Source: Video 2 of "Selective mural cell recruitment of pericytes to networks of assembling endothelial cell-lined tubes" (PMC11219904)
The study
The authors compare two human mural cell types, brain vascular pericytes and coronary artery smooth muscle cells, mixed with human endothelial cells in 3D collagen gels, a serum-free assay of vessel network assembly.

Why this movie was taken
It is one of a set following live co-cultures. By the text, this one has human umbilical vein endothelial cells, not pre-treated with VEGF, with pericytes, at 2 million and 0.4 million cells per mL, in medium with insulin, FGF-2, SCF, IL-3 and SDF-1α. Pericytes carry GFP (green); endothelial cells are unlabelled and seen in the grey transmitted-light image. Single panel, ×10 objective. The methods give one image every 10 min over 0–72 h; no clock or scale bar is visible, and the edited file may not keep one frame per time point.

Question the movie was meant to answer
How do the two cell types change shape, move and position themselves relative to each other over time?

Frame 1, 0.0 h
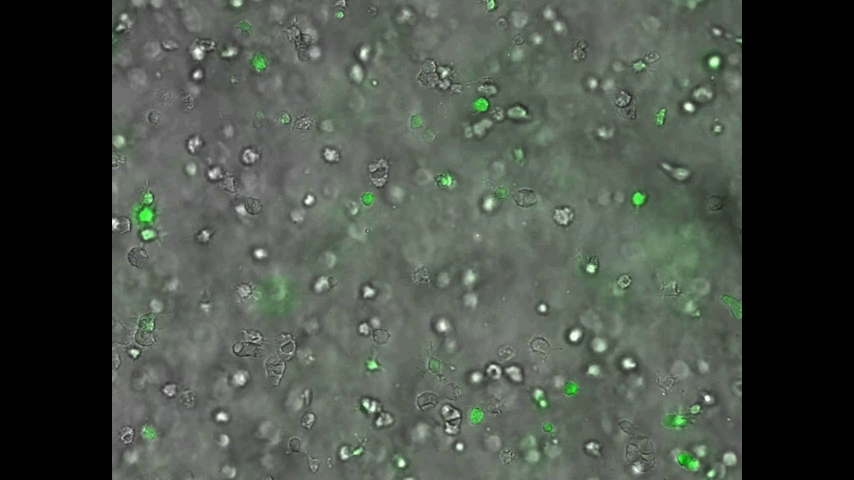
The system is a vessel-forming co-culture in which single human endothelial cells and GFP-expressing brain pericytes, about five to one, are dispersed through a 3D collagen gel and must build a network from scratch. In related assays, endothelial cells bind collagen through integrins, fuse vacuoles into lumens and use membrane-bound MT1-MMP to cut tunnels through the matrix. They also release PDGF-BB and HB-EGF, which draw pericytes onto the tube surface, where both cell types help deposit basement membrane. FGF-2, insulin, SCF, IL-3 and SDF-1α support this without serum. Here the endothelial cells lack VEGF pre-treatment, so the movie can show how they assemble without that priming and whether pericytes find them.

At this point there is no network. Most endothelial cells are still round and isolated, at many depths, though some sit in small clumps, which could be early contacts or incomplete dispersal at seeding. Several have a ruffled or spiky edge and a few send out thin processes, so they have begun to probe the collagen. Some contain clear, partitioned compartments, probably early vacuoles. The pericytes are scattered too, mostly round, with a few short-armed or elongated; some touch endothelial cells, but none yet lies along a tube.

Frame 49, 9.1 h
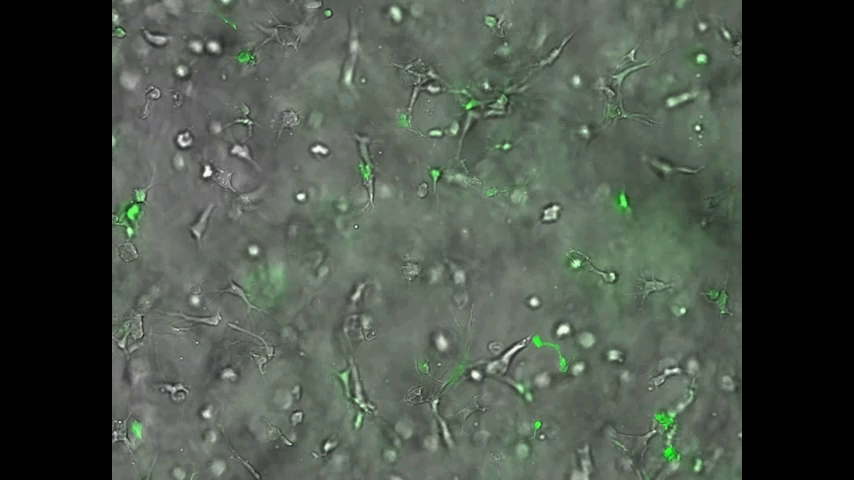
The endothelial cells are moving from isolated probing to assembly, even without VEGF priming. For about the first 3 h most stay round and extend fine processes; between roughly 4.6 and 9.1 h many elongate, branch and join into short multicellular cords. In one group, rounded neighbours extend processes to each other by 4.6 h and draw into a thicker branched cord by 9.1 h. Integrin traction and Rac/Cdc42-driven protrusion probably power this, with MT1-MMP opening paths. Many cells remain round, and no continuous lumen is clear, so this is a set of patches, not a network.

Pericytes change shape too, some later than their neighbours. One stays round until 4.6 h, then sends out a process and by 9.1 h is stretched thin between two swollen ends, one beside that cord's tip. Others already lie against elongated endothelial cells. This fits early recruitment, perhaps by PDGF-BB and HB-EGF, but starting proximity or chance contact could explain some pairings.

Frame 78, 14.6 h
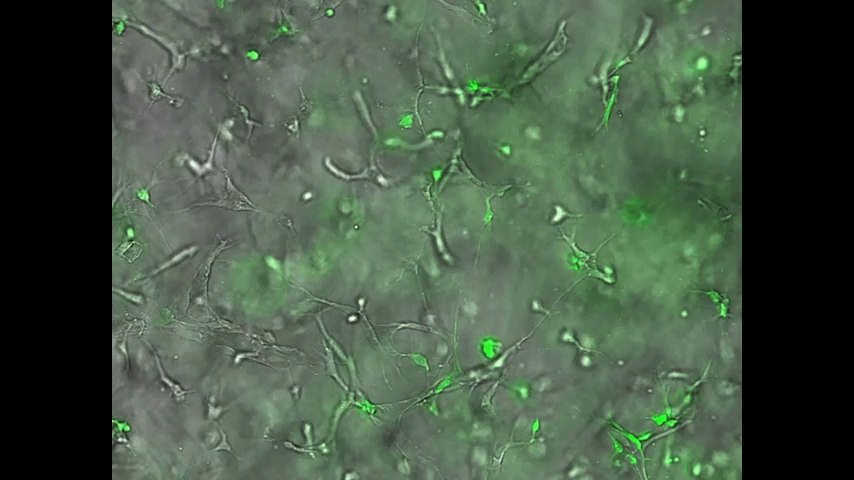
The endothelial cells are now linking separate cords into longer branched ones, and fewer cells remain round. From about 11 h the cord approached by the stretched pericyte sends a fine process from its tip, and a thin strand reaches the cell group beyond by about 12 h. By 14.6 h a continuous bridge joins them, while another thin strand runs from the cord's opposite end toward its neighbour. Pulling on collagen probably aligns fibres that guide such links. Some branches are now thicker, smooth-sided and blunt-ended, perhaps early tubes, but a lumen is not certain.

The pericytes remain mobile after contact. The stretched one pulls its body up to the cord tip by 11 h, spreads along the cord at 12.7 h, then rounds up beside it by 13.7 h. It could be detaching or preparing to divide, so this contact is not yet stable coverage. Other pericytes elongate along cords, most clearly in a branching group where several extend by 14.6 h, consistent with recruitment.

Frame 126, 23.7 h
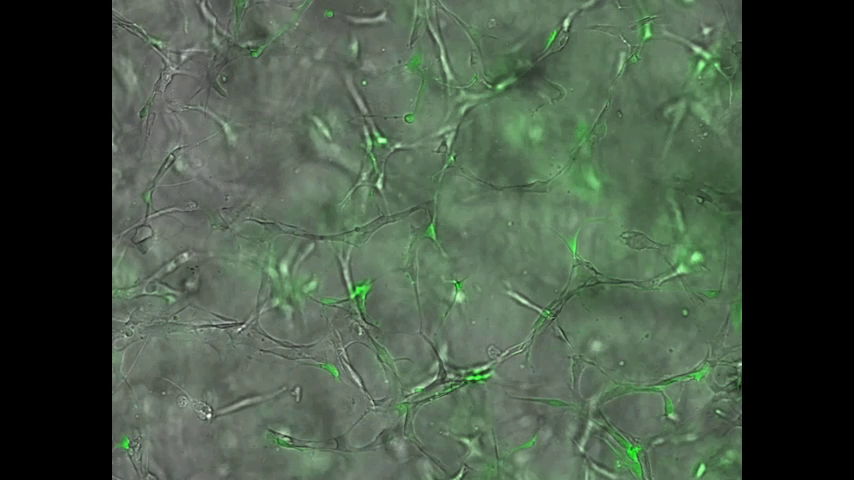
The endothelial cells are turning separate cords into a branching network by trial and error, and single cells leave it and rejoin it. The forked side branch of the upper central cord still reaches into the gel at 16.1 h, but by 16.7 h it has come away as a free, spindle-shaped cell. That cell crawls off across the gel, draws in to a compact, ruffled body by 19.2 h, then elongates and crawls back. By 22.2 h it lies in the gap again, and by 23.7 h a thin strand there bridges the cord to its neighbour. An already opened path might ease the return; in related cultures cells remodel along matrix-free tunnels without further MT1-MMP activity (PMC9441561). The lower cord's once-thin strand becomes a thicker, multistranded link to the group beyond by 22–23.7 h, probably as more cells join along it. Lumens remain unproven.

The pericyte that rounded up beside the lower cord curls around a small round unlabelled cell, then respreads on the cord by 16.8 h, so it was neither leaving nor dividing. A second pericyte climbs from a side limb and is compact at 22.8 h; its two parallel streaks by 23.5 h could be one cell straddling the cord or new daughters. The pericyte at the lost fork crawls away and stays spiky and alone in the gel. Another stretches along the upper central cord between 19.2 and 22.2 h, consistent with continuing recruitment.

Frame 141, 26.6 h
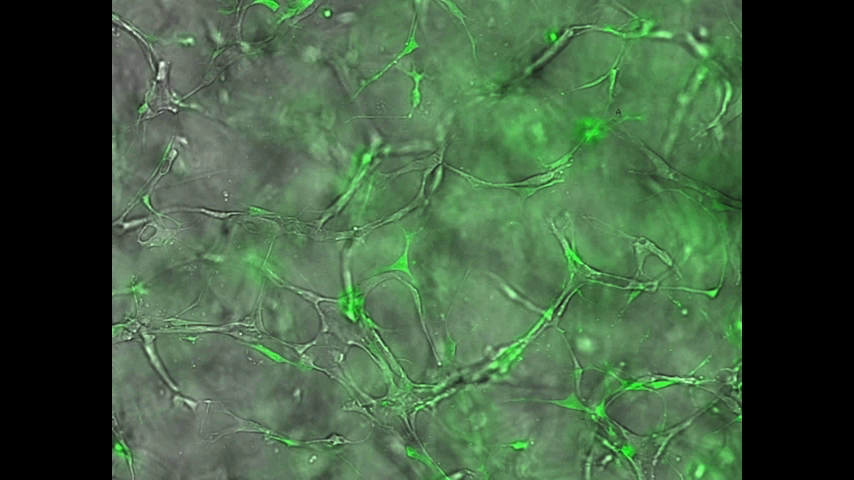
The endothelial cells are now closing branches into loops, while pericytes travel between and along them. One pericyte lets go of the end of the cord above by about 25 h, then settles by 26.6 h on an arched endothelial strand that has thickened beneath it. Another moves from the upper junction along the curved cord between about 24.7 and 26.6 h, as that link becomes thicker and multistranded. The free, spiky pericyte stretches into a spindle and nears the arch's lower end. Such crawling could spread coverage along a growing network, probably guided by endothelial PDGF-BB and HB-EGF, though the frames cannot show the signal.

A lone oval endothelial cell elongates and appears to join the right-hand cord by 26.6 h, so single cells still feed the network. The two bright streaks on the lower cord merge into one compact body by 24.3 h, which slides along the cord and spreads over it by 26.0 h; a single pericyte straddling the cord fits this better than division. The abrupt field-wide brightening between 26.0 and 26.2 h is probably an acquisition or focus change, not increased GFP expression. Lumens remain unproven.

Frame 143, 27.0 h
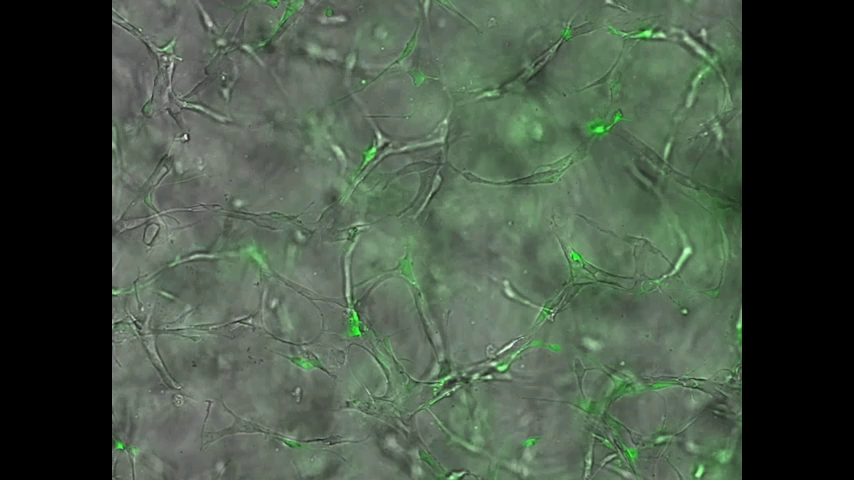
The endothelial network changes little in this short step, while its pericytes visibly move. The arched strand was already joined to the lower cord; it now reads as a wider segment with two parallel edges, which suggests a tube, though a lumen is still unproven. The curved cord below the upper junction dims but can still be followed as a faint line to the cell group beneath at 27.0 h. A thicker, blunt-ended branch beside it sharpens at the same time, so two overlapping layers exchange focus, and retraction is not needed to explain the view.

The pericyte on the arch stays put, while the one at the foot of the vertical cord draws into a compact body and shifts down, probably by releasing its upper adhesions and contracting. Another beside the lower cord extends an arm into the gel, so contact still does not mean fixed coverage. The field-wide jump by 26.8 h, with dimmer GFP, probably reflects refocusing, so small changes in cord width are unreliable.

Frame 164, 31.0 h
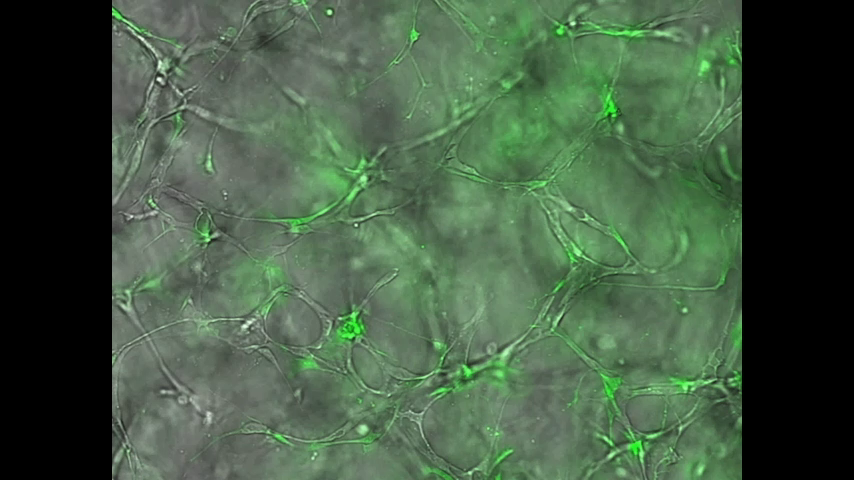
The endothelial cells are still exchanging connections, and the arch shows that closing a loop does not make it permanent. The arch is sharp and complete at 28.5 h, then opens at its crest. By 29.3–29.6 h the limb beside the vertical cord, still rooted at that cord's foot, ends in a blunt tip, and it stays that way to 31.0 h; the other limb remains as a blurred rod on the lower cord. Failing adhesions under actomyosin pull could explain the break, though movement in depth contributes. Elsewhere, two strands now join the long curved cord to the right-hand junction, enclosing a new gap, and a rounded loop tightens at lower left. These gaps are spaces between cords, not lumens.

The arch's pericyte crawls down the freed limb after 29.1 h and reaches the foot of the vertical cord by about 30 h. The pericyte from that foot meanwhile travels down a strand until about 29.5 h and returns by 31.0 h, so the compact, lobed body there may be more than one cell. These pericytes patrol rather than anchor. Another leaves the upper central junction and spreads along the leftward cord, extending coverage there.

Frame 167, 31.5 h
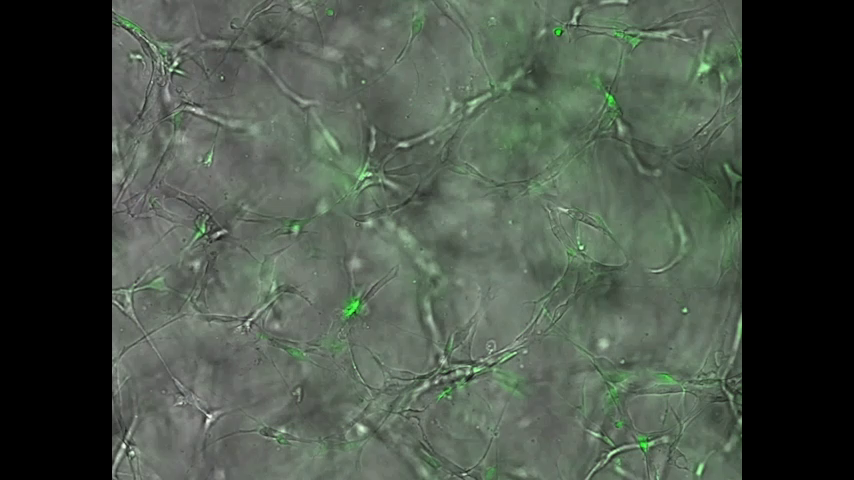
The endothelial network is layered in depth, and most of what changes here is which layer is seen, not remodelling. By 31.3 h GFP dims across the field and many cords blur. Other smooth, thick branches sharpen, and both had been visible before. One descends to the lower cord and is probably the arch's other limb, so only the arch's crest was lost. The other, below the upper right pericyte, had run on as a long curved branch at 30.2 h; it now ends in a blunt knob that faces the lower curved segment across a faint thread. That branch may have thinned or parted there, although depth could hide its middle.

The rounded loop at lower left loses its right wall over the same step, leaving a frayed, tapering upper branch. That could be real detachment, but it could equally be wall leaving focus.

The pericytes give firmer evidence of shape change. The lobed body at the foot of the vertical cord narrows, and the upper right pericyte lengthens along its strand, probably by cytoskeletal rearrangement while still attached. One at the top right cord's end now looks compact and round, perhaps losing adhesion. Lumens remain unproven.

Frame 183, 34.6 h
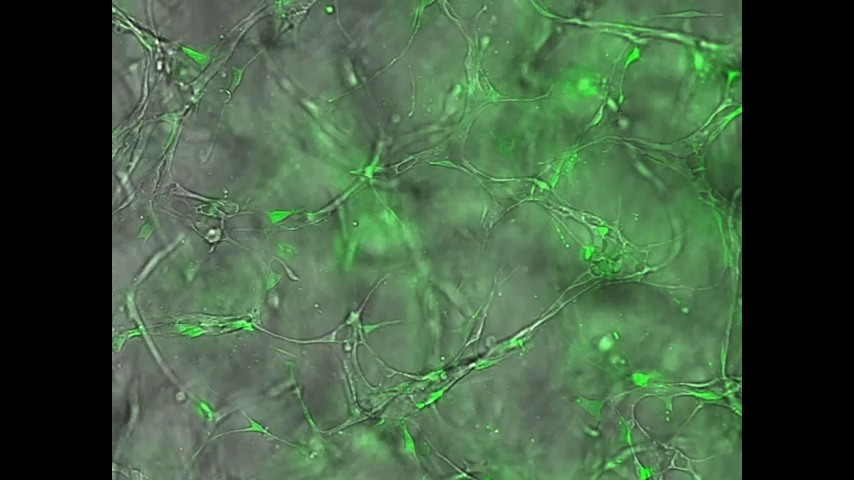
The endothelial cells keep rebuilding junctions, with retraction and reconnection happening on the same branch. The curved branch below the central junction shortens to a blunt tip by 32.5 h. A rounded, hollow-looking tip appears by 33.6 h, and by 34.6 h it reaches the star-shaped pericyte at that junction. Failed adhesion followed by renewed protrusion would explain this, though depth changes blur the sequence. At the upper right, the two facing segments of the long curved branch touch again by 32.5 h and read as one smooth branch by 32.9 h, sharp at 34.0–34.4 h. A strand also links the lower-left cord to the foot of the vertical cord, then draws into a smooth arc by 33.6 h, suggesting tension.

At the right, the open triangular loop gives way by 33.6 h to a compact, partitioned mesh joined to the lower cord. Its compartments could be vacuoles or developing lumens, or merely spaces between crowded cells.

The lobed pericyte lengthens and climbs the vertical cord after 32.5 h, further evidence of patrolling. Others gather at the mesh by 34.6 h, consistent with recruitment. GFP dims at 34.0 h and rebounds, so brightness tracks focus more than expression.

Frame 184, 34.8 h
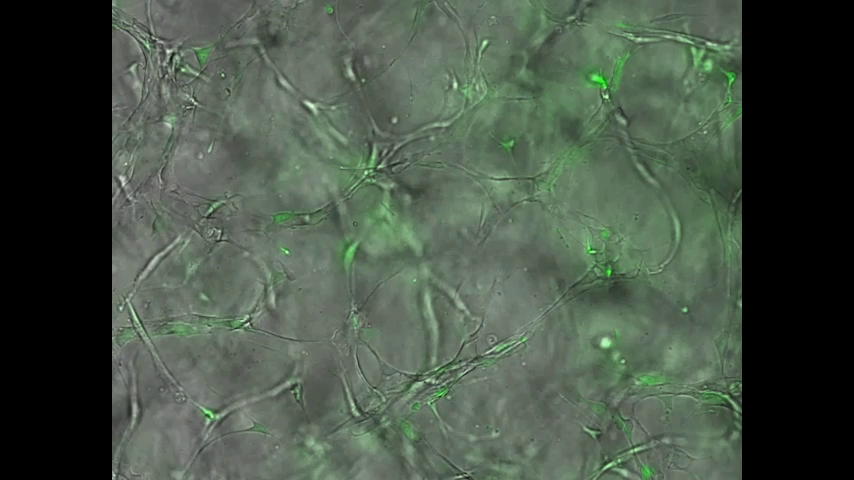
The endothelial network probably changed little here; a shift in focal plane exposes a layer built earlier. The long curved branch below the upper right pericytes was a faint, blurred band at 34.6 h but had already been sharp and continuous at 34.0–34.4 h, so its clarity now is not growth. It again looks smooth, with two parallel edges, and runs almost to the crowded mesh. At 31.5 h only a faint thread had joined its two halves, so its present continuity probably dates from about 32.5–32.9 h, when the endothelial cells rejoined them or the middle came into view. Similar thick branches sharpen above the lower cord. Their even width favours tubes, but no lumen is proven.

Bright pericytes sit near the curved branch's two ends, while its middle shows little GFP, suggesting uneven coverage. The mesh compartments blur, so their nature stays unresolved, and the dimmer GFP does not indicate pericyte loss.

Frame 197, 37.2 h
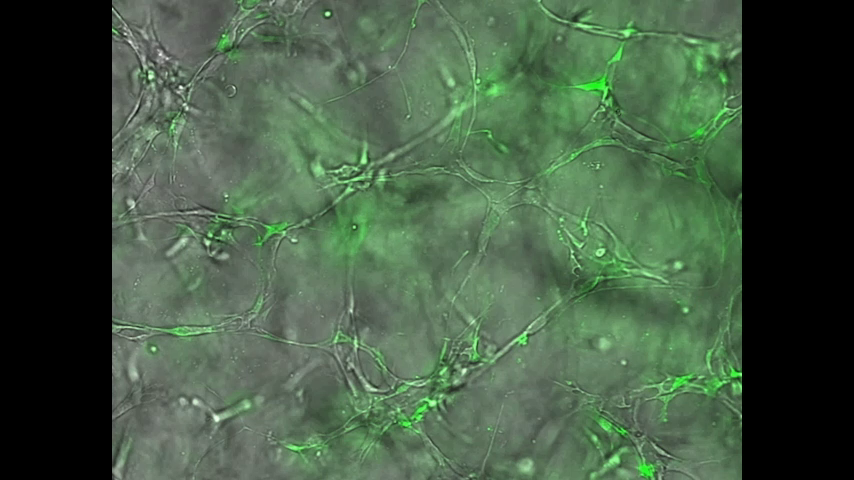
The endothelial network is losing smooth branches in one layer while strengthening links in another. The long curved branch lost its middle within about an hour. By 36.1 h its upper part is sharp again, yet it ends as a short stub, facing another stub beside the mesh; the lower one rounds into a blob by 37.2 h. Defocus alone therefore does not explain the gap: the branch probably broke or detached and recoiled under actomyosin tension. Its middle had little GFP, so poor pericyte support might contribute, but this is only a correlation. Smooth branches at the left also shrink to stubs, although depth is harder to exclude there.

The cords around the upper right junction instead merge into broad, smooth arches with GFP along them, consistent with pericyte-associated consolidation. The pericyte above extends down its strand at 36.1 h, then draws back while keeping a long arm in the gel. The mesh opens into a triangular frame, so at least some compartments were probably spaces between cells rather than lumens.

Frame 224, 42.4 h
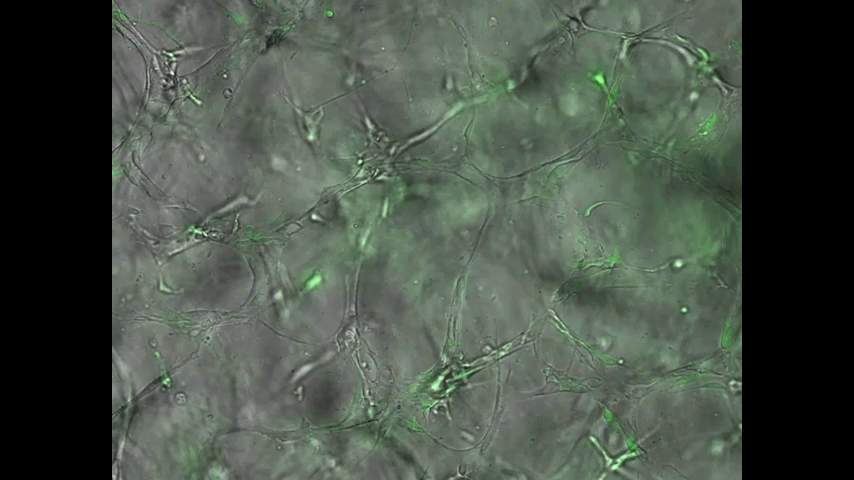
The endothelial cells are consolidating loose meshes into cords and adding links between them. The triangular mesh narrows by 38.9 h into a partitioned, ladder-like cord between the central junction and the lower cord, and keeps that form until 41.4 h. Its compartments could be lumens or gaps between crowded cells. Pericytes concentrate at its foot, again fitting recruitment. A fine strand curves from the lower cord toward the lower right group by 39.9 h and is broader and chambered by 40.7 h, probably as more endothelial cells join. The strand from the central junction to the lower cluster also becomes continuous and double-edged, with a pericyte stretched along it at 41.4 h.

At the upper right, a spindle-shaped pericyte spans the gap between the junction and the top cord at 37.2 h, and a clear double-edged cord occupies that route by 38.4–38.9 h. A thin strand had already crossed there at 31.0–35.1 h, so the pericyte is probably travelling on, and perhaps helping to reinforce, an existing endothelial link rather than pioneering one. The ladder's fading at 42.2–42.4 h is probably a focal shift, since it faded at 38.0 h and returned.

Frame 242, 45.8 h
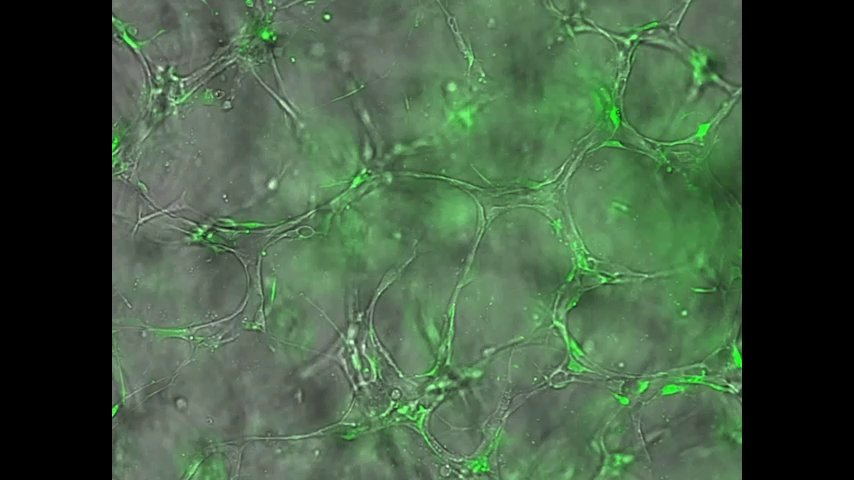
The endothelial cells keep the right-hand link between the long arched cord and the group below, and smooth it into a cord. The partitioned ladder fades at 42.4–44.1 h to faint edges that still trace its path. When it sharpens at 44.6 h the link is narrower and less partitioned, and by 45.8 h it is a double-edged cord ending in a broad, webbed junction on the arch. Consolidation of the same structure fits better than a new bridge, although a brief loosening while it was blurred cannot be excluded. Tension at the shared junction could explain its smooth, concave edges. It may be a tube, but no lumen is proven.

Pericytes accompany this: a small GFP-bearing tip appears beneath the junction by 44.6 h, and by 45.8 h pericytes line the cord. The pericyte with an arm in the gel spreads onto the upper right cord by 44.1 h, consistent with recruitment. A hooked pericyte that touched the ladder's edge until about 42 h is now free in the gel and shortens, so attachment is reversible. The brighter GFP and the faded diagonal branch at 45.8 h probably reflect focus.

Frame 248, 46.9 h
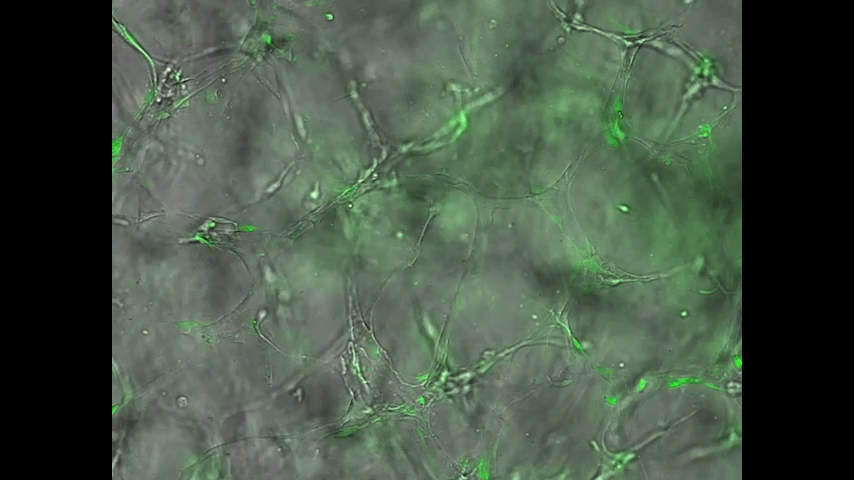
The endothelial plexus on the right stays intact, as expected if its link is structurally held. The arched cord and link fade at 46.2 h, return continuous and double-edged at 46.4–46.5 h, then fade again by 46.9 h, so the late loss is a focal change, not regression. The other layer now shows the thick diagonal branch leaving the central junction, with a pericyte along it. This supports the earlier view that it was merely out of focus at 45.8 h.

Above the lower cord, a slender endothelial branch invades the gel toward the arch. Its tip and the swelling behind it lie further along at each successive view from 45.8 to 46.9 h, whichever layer is sharp, so real advance explains this better than depth. A leading cell pulling itself forward, with MT1-MMP opening the collagen, is the probable cause.

The pericyte at the upper right junction lengthens up the vertical cord by 46.5 h, so it still remodels while attached. A short rod-shaped pericyte alone in the gel looks compact by 46.9 h, perhaps retracting its processes.

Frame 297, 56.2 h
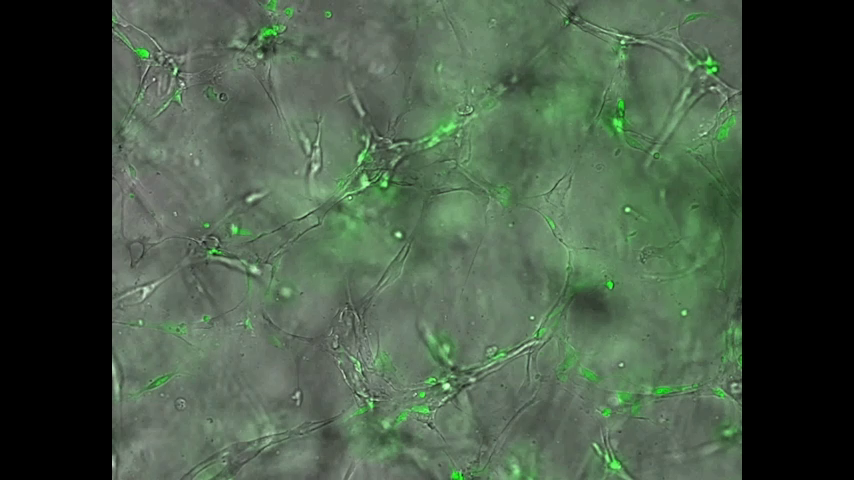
The endothelial plexus is gaining one branch and losing another across the same central gap. The slender branch above the lower cord meets the arch by about 47.3–47.5 h, completing its advance, and at 48.4 h it is a continuous limb in a sharp layer of broad, double-edged cords joined at webbed junctions.

The neighbouring strand from the arch to the lower cluster goes the other way. Its two pericytes climb toward the arch between 48.4 and 51.1 h and sit on or near the arch by 55.1 h. The strand is still double-edged at 52.2 h, then narrows from below and is only a thread by 55.7–56.2 h, even where the arch beside it is sharp. Loss of pericyte support could contribute, but the order is only a correlation; failing adhesions or withdrawal of the endothelial cells could also explain it.

The lower-left loop looks fragmented at 51.7 h but is whole and sharp again at 53.8–54.0 h, so that was mainly focus. Some pericytes there shorten, and a spindle-shaped one lies alone in the gel by 54.7 h. The lower cord becomes a smooth, double-edged segment by 53.2 h and joins the arch's right-hand link by 54.0 h, with pericytes along it, suggesting consolidation. Lumens stay unproven.

